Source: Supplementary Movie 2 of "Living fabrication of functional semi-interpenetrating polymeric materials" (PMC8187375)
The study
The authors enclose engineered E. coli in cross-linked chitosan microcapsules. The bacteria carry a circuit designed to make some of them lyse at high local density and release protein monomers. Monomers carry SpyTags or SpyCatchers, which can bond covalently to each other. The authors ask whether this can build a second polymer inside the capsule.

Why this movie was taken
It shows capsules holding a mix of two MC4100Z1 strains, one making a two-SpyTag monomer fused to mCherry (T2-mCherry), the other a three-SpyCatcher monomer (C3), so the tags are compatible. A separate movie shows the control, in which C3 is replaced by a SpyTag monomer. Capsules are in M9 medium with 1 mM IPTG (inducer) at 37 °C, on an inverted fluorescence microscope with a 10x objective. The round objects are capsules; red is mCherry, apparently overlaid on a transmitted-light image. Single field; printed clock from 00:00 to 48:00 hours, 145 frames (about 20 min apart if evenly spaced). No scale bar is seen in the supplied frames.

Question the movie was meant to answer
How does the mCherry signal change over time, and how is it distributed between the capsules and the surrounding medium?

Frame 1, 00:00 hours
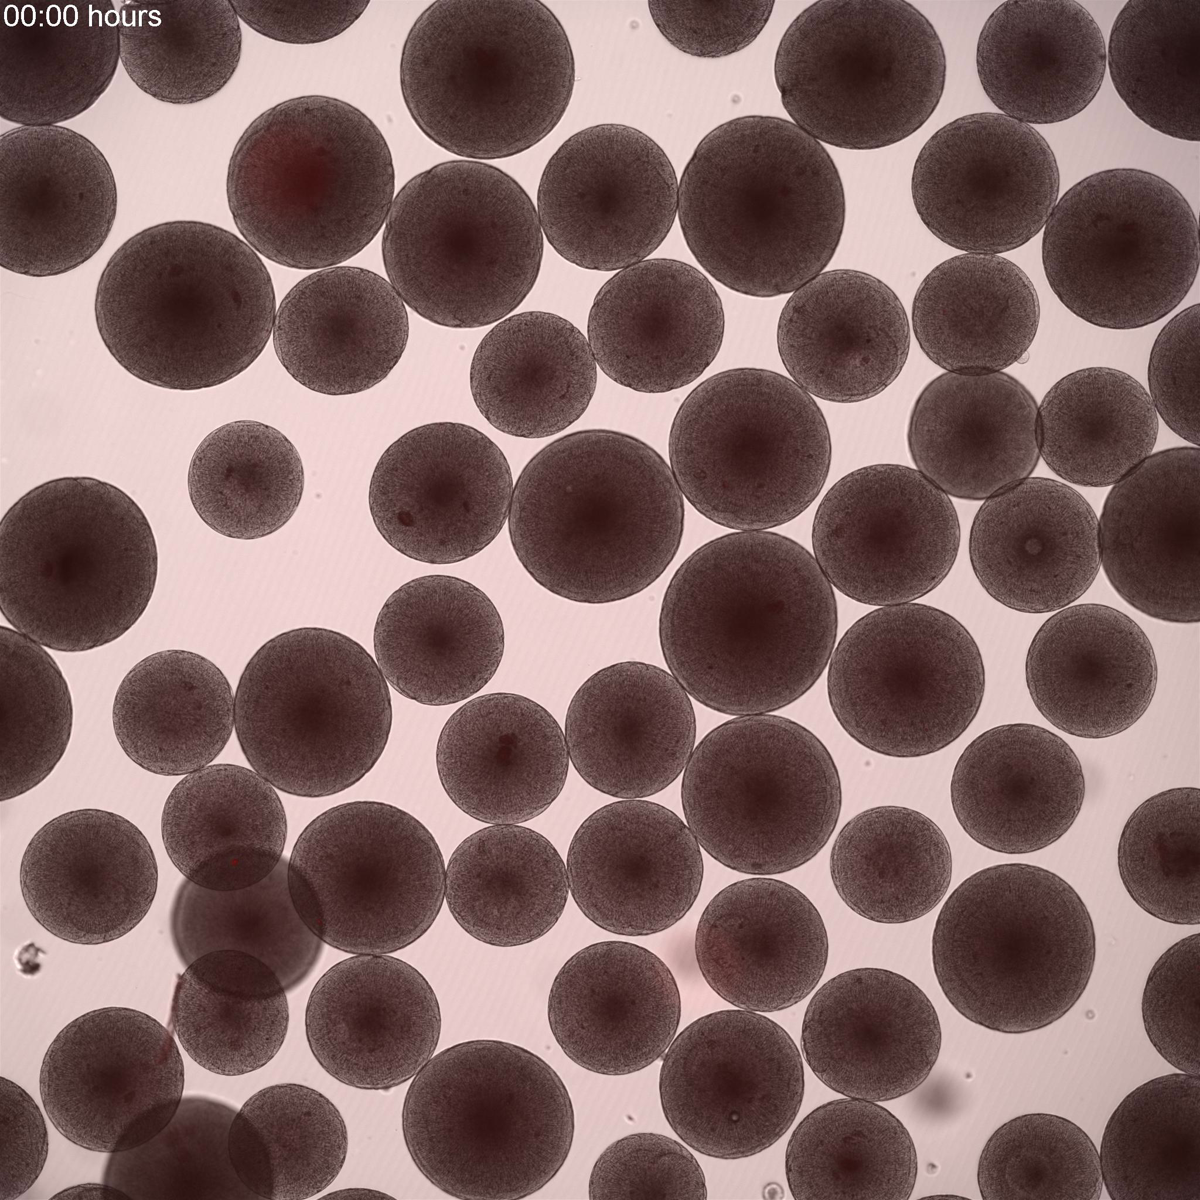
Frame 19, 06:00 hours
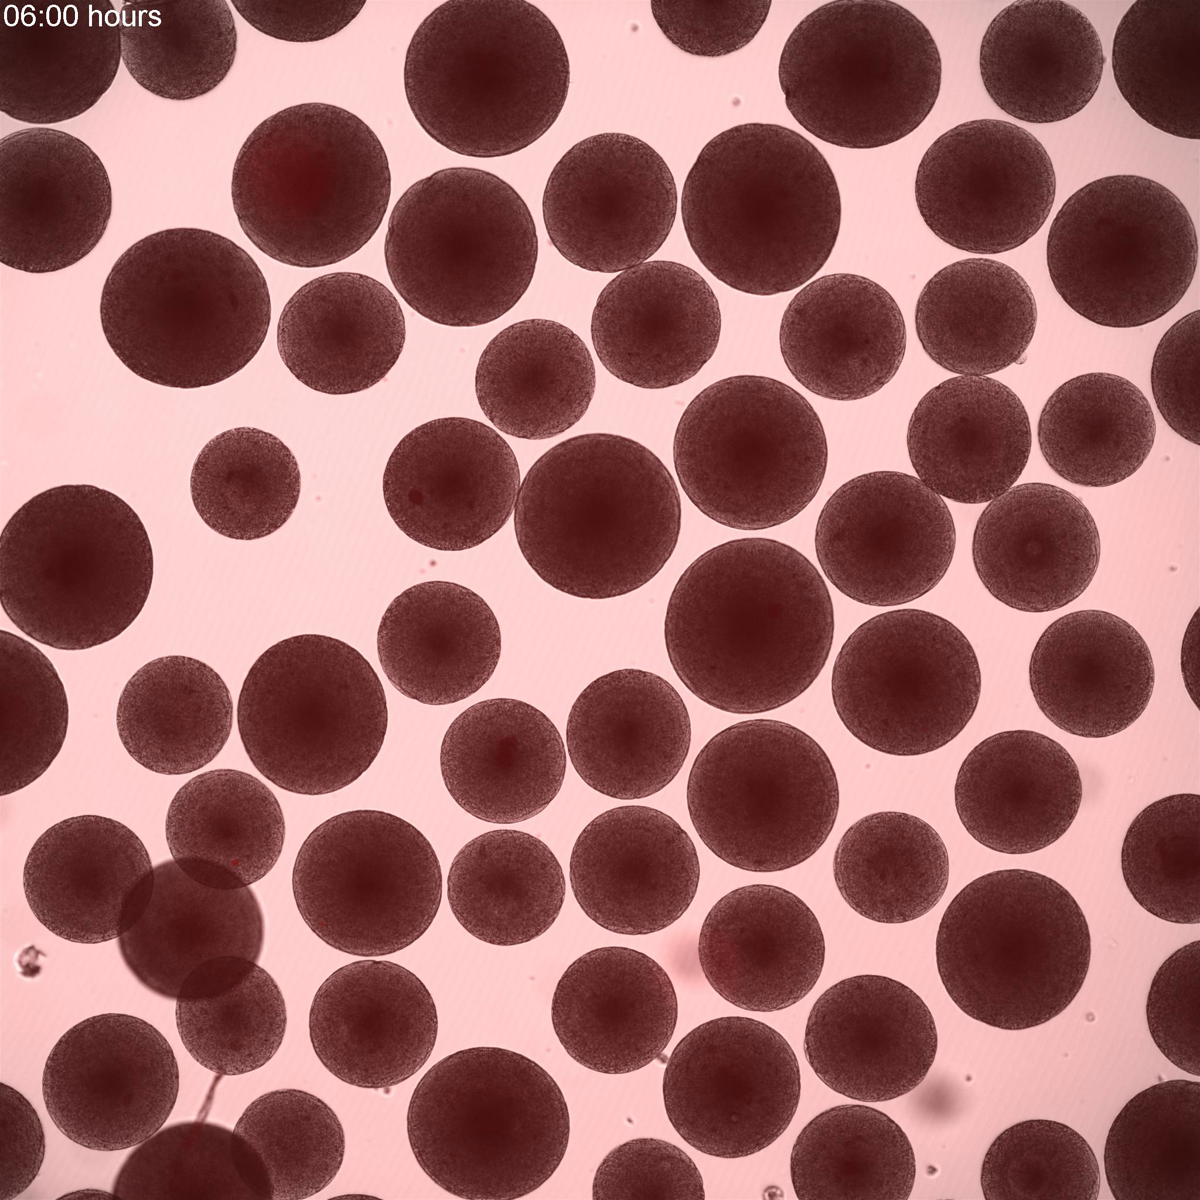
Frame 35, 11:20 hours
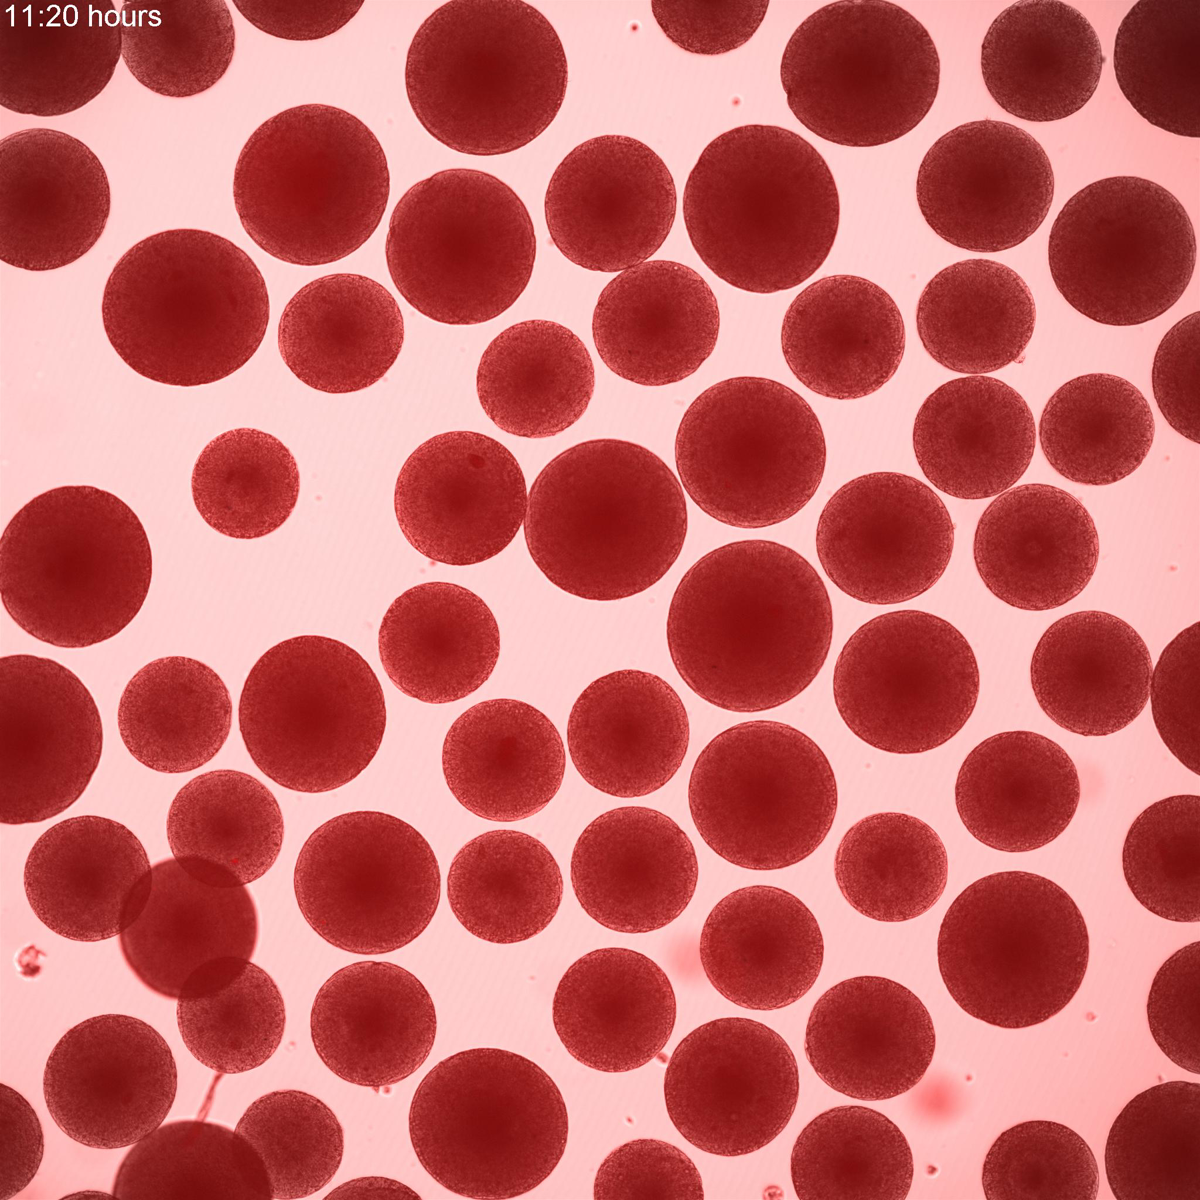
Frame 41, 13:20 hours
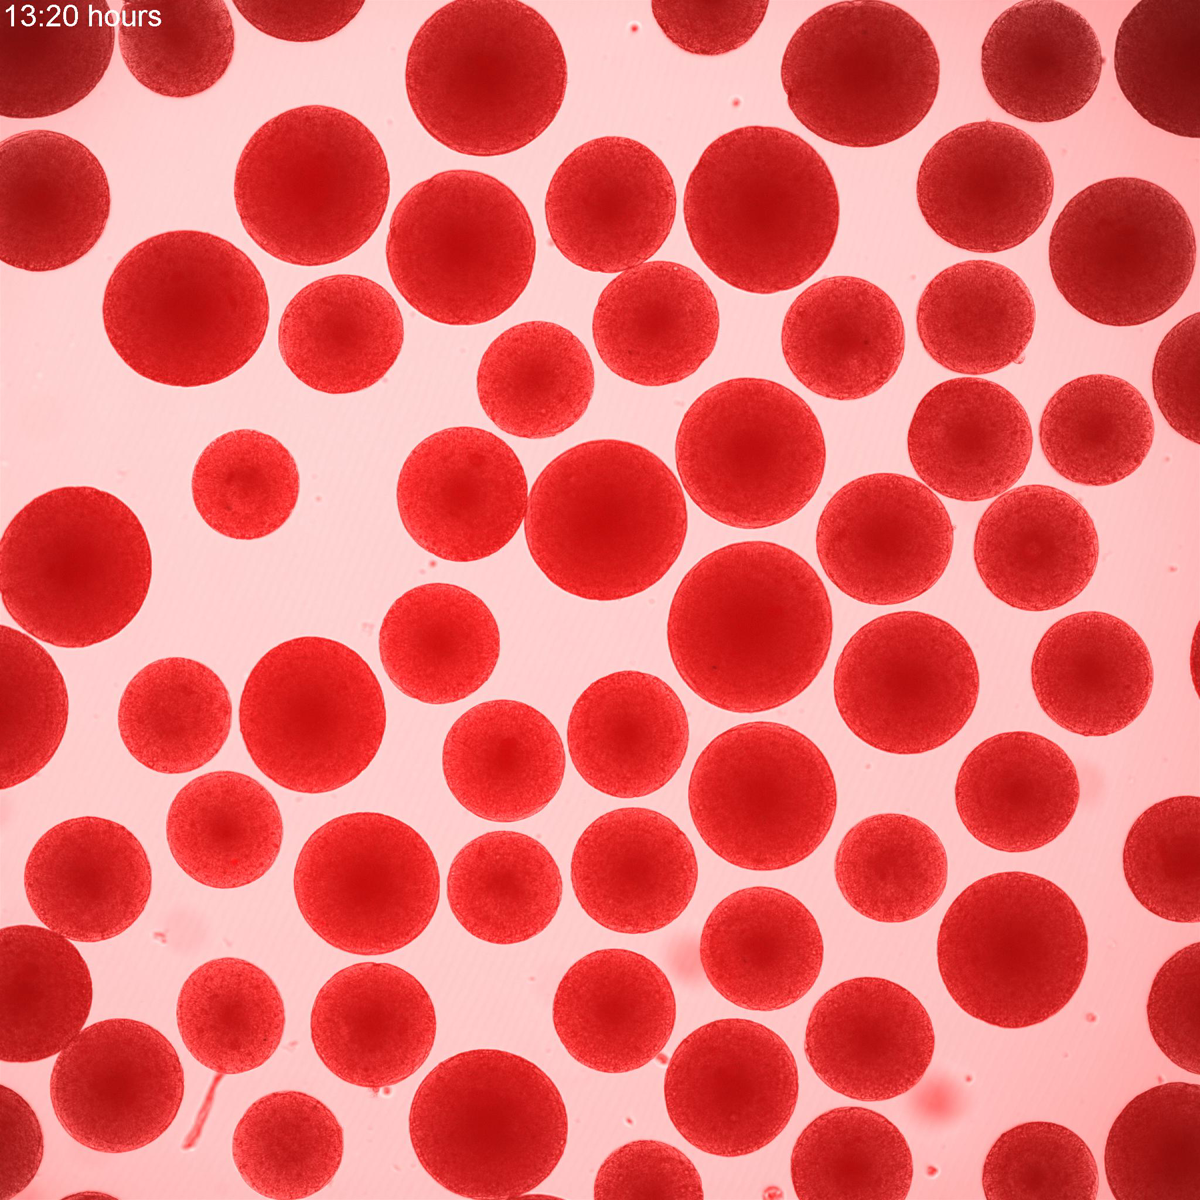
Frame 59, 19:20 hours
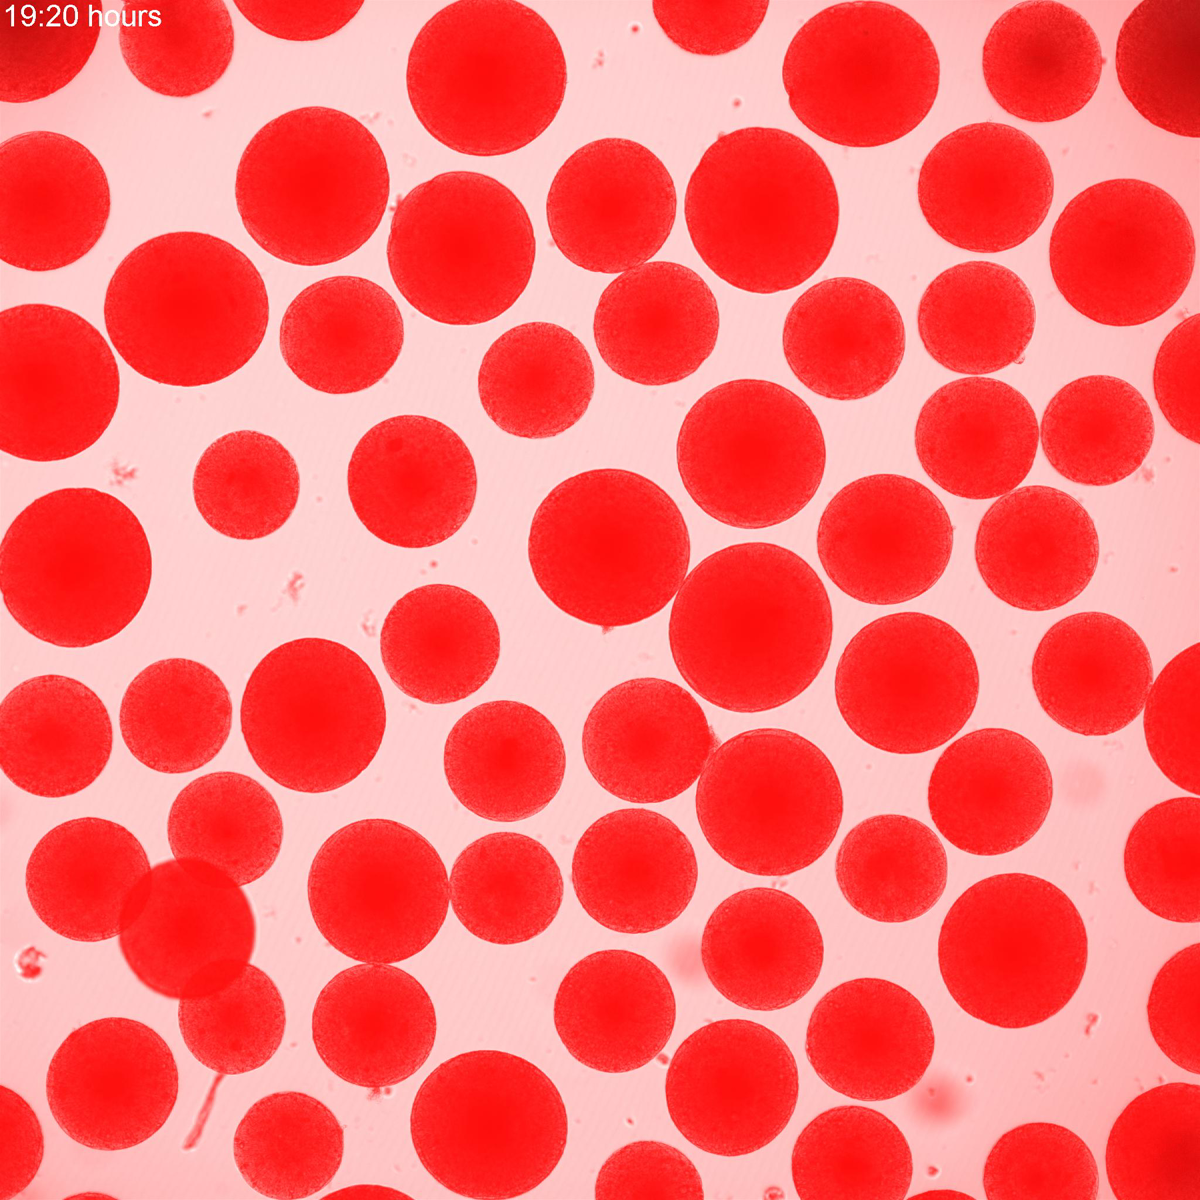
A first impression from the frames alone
Non-living dark objects in the medium gain mCherry signal along with the capsules. A refractile particle and a thin strand are present from the first frame and look neutral at first. Both take on strong mCherry signal by about 12 to 15 hours, as the capsules do. They are dark enough to show added fluorescence where the clear medium is clipped. Capsule signal also does not rise with capsule size. A large share of the apparent capsule signal could therefore be a field-wide layer of fluorescence from released protein above and below the focal plane, seen against any dark object. Protein binding to the objects is the main alternative. If the layer reading is right, the movie's main visual contrast could appear without retention.

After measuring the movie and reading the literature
Medium glows as much as the capsules early
In the movie said to show red protein trapped inside bacterial capsules, the surrounding liquid reddens at least as fast as the capsules for as long as it can be read (about 7 hours) and dark debris in it keeps pace to about 12 hours, after which the red display channel is at its maximum and the pale look of the liquid is no evidence that it is dark.

What could not be tested comes first: no raw mCherry channel, beads or washed capsules are available, and after about 13 h no medium pixel escapes the red ceiling. Nothing here tells whether protein is retained at 24 h.

The paper uses this movie to argue that SpyTagged mCherry is locked inside capsules when a SpyCatcher partner is also released. The first reader saw inert objects in the liquid turning red and suspected a field-wide glow.

Red minus green isolates the mCherry overlay. It starts flat, about 25 units everywhere. At 4 h the rise is 19 in liquid beside the particle, 17 in the particle and 15 in nearby capsules. Where the ring of liquid around a capsule is unclipped, the liquid is redder in 28 of 29 capsule measurements between 4 and 7 h. The control behaves alike. So the movie shows no better retention than its control while it can be read.

The liquid then clips: its transmitted light near 200 leaves room for about 55 units of red. Darker objects have more room. Between 9 and 11 h, 14 of 14 measurements at five places read 1.12-1.25 times nearby capsules, and the particle continues so to 12 h. Control objects give similar ratios, so binding is not needed, though it is not excluded. The strand is a weak witness: it drifts and is slightly red from frame 1.

Capsule signal follows position in the field (94-97% of variance), not diameter, and does not add where two capsules overlap. Strong scattering could mimic both. A control spot of constant contrast argues against a gain change; the equivalent spot in this movie is not constant.

At 24 h, 98% of liquid and 96% of capsule pixels are at the ceiling here, but none of the control's capsule pixels. Brightening a control frame gives red capsules on pale liquid. The look can arise without retention; that it did is inference.

Evidence the other way: in Fig. 3a, washed-capsule enzyme activity is alike in the two conditions to about 12 h and then rises clearly with SpyCatcher. My window ends where that difference begins, so early equality agrees with the enzyme data. Two border regions at 14:20 read below capsules.

The paper reports only merged stills and the opposite reading. Clipped overlays and widefield depth are known hazards; this instance was not found in print. That the glow is released mCherry is inferred. Unmerged frames would settle it.

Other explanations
1. Protein binds the particle, strand or debris (about 0.15). For: sticky tagged protein; objects exceed capsules by 10-25%; strand is red from frame 1. Against: in the readable window the particle is no redder than adjacent medium (17.3 vs 19.1, frame 13); control objects give similar ratios. Cannot be excluded at 7-12 h.
2. mCherry retained, medium dark (under 0.05 up to 7 h; about 0.1 at 7-12 h; about 0.4 that retained signal dominates by 24 h). For: caption; washed sections; Fig. 3a divergence after 12 h. Against: medium exceeds capsule while measurable. Untestable after clipping.
3. Out-of-focus haze from capsules (about 0.1). Against: in the control E rises away from capsules (94 at 4-8 px, 101 at 60-80 px, frame 41). For: in Movie 2 frame 13 it is flat to slightly falling (44 to 42).
4. Lamp, exposure or auto-scaling drift (under 0.05). Against: constant control spot contrast. For: the Movie 2 spot contrast is not constant, falling 18 to 8 before the peak moves elsewhere.
5. Autofluorescence of medium or bacterial products (about 0.15). Not separable; the display argument would still hold.
6. Video chroma blur (under 0.05). Large flat areas unaffected; leakage from clipped medium would lower small-object values.
7. Capsules scatter so strongly that surface brightness does not depend on size even if filled. Could explain size and overlap results by itself, not the medium result.

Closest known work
Nearest opened: PMC8187375 (source): same movie and stills, opposite reading. PMC13205668 (opened by keyword): later semi-interpenetrating living material with SpyCatcher and SpyTag-mCherry; measures released mCherry in supernatant and cites the source; passages read do not re-examine these movies. PMC11368818 (opened by keyword): widefield images project light from all depths and bias intensity; same principle, for single cells. PMC9949169 (abstract only): image-publishing checklists. Left as new: the measurement that in these two movies medium is at least as red as capsules early, and that Movie 2's medium is clipped from 5-7 h. No critique found in searches 21-23, 26-28, 31.

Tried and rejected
Frames where a drifting capsule covered the particle (5, 41, 54) were removed in a check. A search for unclipped medium regions after frame 44 found none at frames 50, 59, 73, 100 and 145; the two at frame 44 touch the picture border and read below capsules. The Movie 2 spot contrast is not constant, so the additive test rests on the control spot. The size regression could not be run in the control (5-9 capsules), and in Movie 2 its small negative slope is significant at frames 28-38. All-field medians show a smaller capsule-medium difference than the rings (42 vs 44 at frame 13). I dropped my earlier claim that the 24 h still is probably mainly clipping, after opening Fig. 3a.

